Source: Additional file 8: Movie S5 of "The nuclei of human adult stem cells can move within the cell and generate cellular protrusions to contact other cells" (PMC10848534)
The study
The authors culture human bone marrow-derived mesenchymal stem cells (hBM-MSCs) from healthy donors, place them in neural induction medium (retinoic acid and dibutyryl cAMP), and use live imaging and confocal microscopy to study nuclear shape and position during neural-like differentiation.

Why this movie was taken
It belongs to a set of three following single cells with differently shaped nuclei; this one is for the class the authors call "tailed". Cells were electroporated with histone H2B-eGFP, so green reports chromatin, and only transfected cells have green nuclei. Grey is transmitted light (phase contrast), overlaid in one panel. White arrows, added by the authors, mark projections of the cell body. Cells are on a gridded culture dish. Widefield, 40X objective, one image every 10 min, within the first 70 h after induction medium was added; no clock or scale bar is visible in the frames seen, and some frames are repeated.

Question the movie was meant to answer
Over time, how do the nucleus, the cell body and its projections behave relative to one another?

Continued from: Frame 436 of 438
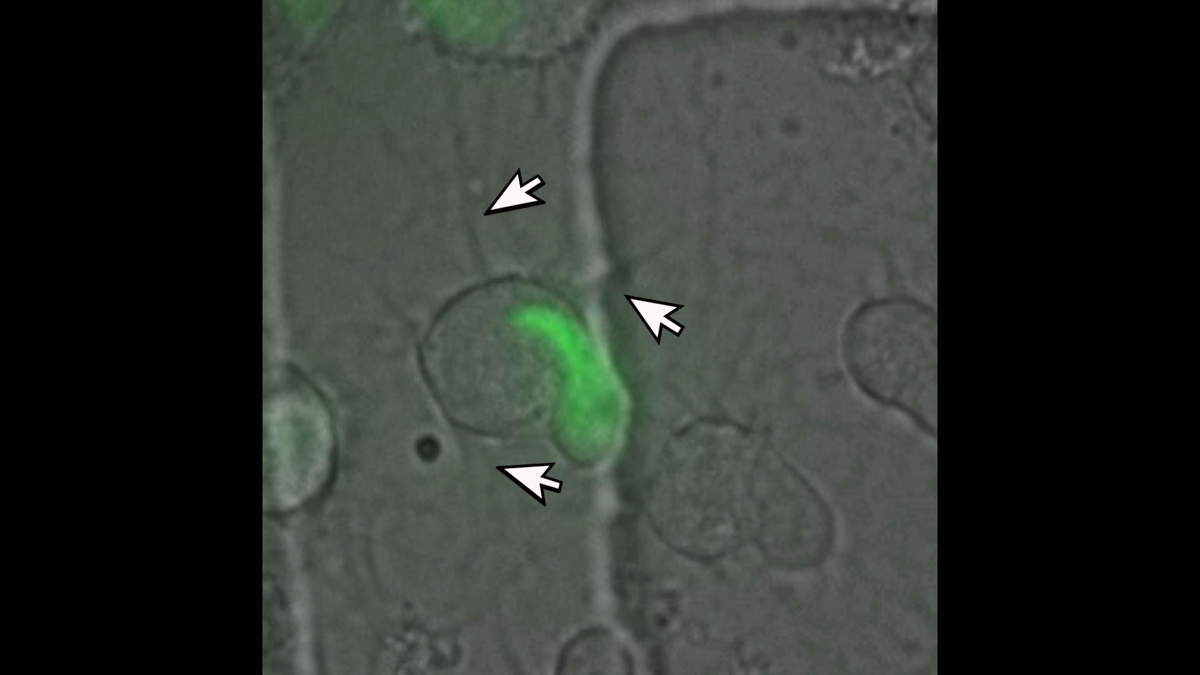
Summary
The cell keeps a deformable nucleus with a broad head and narrow tail inside a compact, mostly round body, and turns it around the cortex. The file repeats each image about six times, so its 438 frames hold 70 images. At one image every 10 min they span about 11.5 h of the 70 h culture. At the start, H2B-eGFP shows the head at the grid-line flank. It reaches the lower pole by about 2.3 h (frame 89), rocks there, and crosses to the opposite flank by about 5 h (frame 195). It rocks with little net gain from about 6.3 to 8.2 h, and points to the upper side by 8.5 h (frame 320). It is back at its starting angle by about 10 h (frame 376) and roughly 50° beyond by the end. This is about 1.1 circuits in a single net direction, with reversals and pauses. The head sometimes moves first and the tail follows, but often both shift within the same 10 min. The nucleus repeatedly bulges outward, and the cell rounds again between bulges. Cytoskeletal motors, actin flow or cortical tension probably supply the force, but none is labelled.

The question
The nucleus moves much more than the cell body, and its bulging head locally reshapes the body outline (frames 1, 320 and 436). The projections do not go round with it. Fine processes sharpen and fade at the same three arrowed sites, above, below and facing the grid line, although the arrows are adjusted slightly. A dark cytoplasmic granule also holds nearly the same place for about 5 h (frames 114–301) while the head turns about 160°. The nucleus therefore moves inside the cell, rather than being carried by rotation of the body or its contents, at least over that period. Coupling to any single projection looks loose and temporary. One distinct stalk lies beside the head in frame 139 and is gone one image later, frame 233 shows a process near the tail and frame 289 one opposite the head. The head passes the grid-line flank process around frames 376–395 without stopping. Focus changes and the grid line hide some projection dynamics. This is one cell, but a companion movie of a cell with a tail-less nucleus also shows the nucleus changing position while processes stay, and a labelled nucleus in the uninduced companion movie stays oval in the sampled frames over about 20 h.

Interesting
First, the nucleus makes just over one net circuit in one direction, sometimes head first (frames 358–414). Force may act near the head, as by envelope-bound dynein or actin flow. In patterned C6 glioma cells, dynein inhibition impairs nuclear oscillation while myosin II is dispensable, whereas coupled nuclear and cell movements in U87 cells depend on actomyosin (PMC3972233). The direction here is fairly certain, the mechanism is not. Inhibiting dynein, myosin II or LINC complexes while tracking both nuclear ends in 3D would test it.

Second, the head-tail shape survives repeated bending, folding and straightening. Uneven lamina stiffness could preserve it, or packed organelles could keep reimposing it. Confidence is moderate, because tilt alters apparent width. Lamin A/C and B1 imaging, lamin knockdown, and 3D volume measurements would separate these ideas.

Third, the head repeatedly bulges out and the body rounds again, while the unlabelled neighbour across the grid line also cycles lobes and constrictions (frames 320, 411 and 436). Earlier work on these rounded cells attributes transient surface protrusions to nuclear movement (PMC9712539), but fluctuating cortical contractility could drive both here. Confidence is low, since the neighbour's nucleus is unlabelled. Myosin and membrane reporters, with blebbistatin and uninduced controls, would test this.

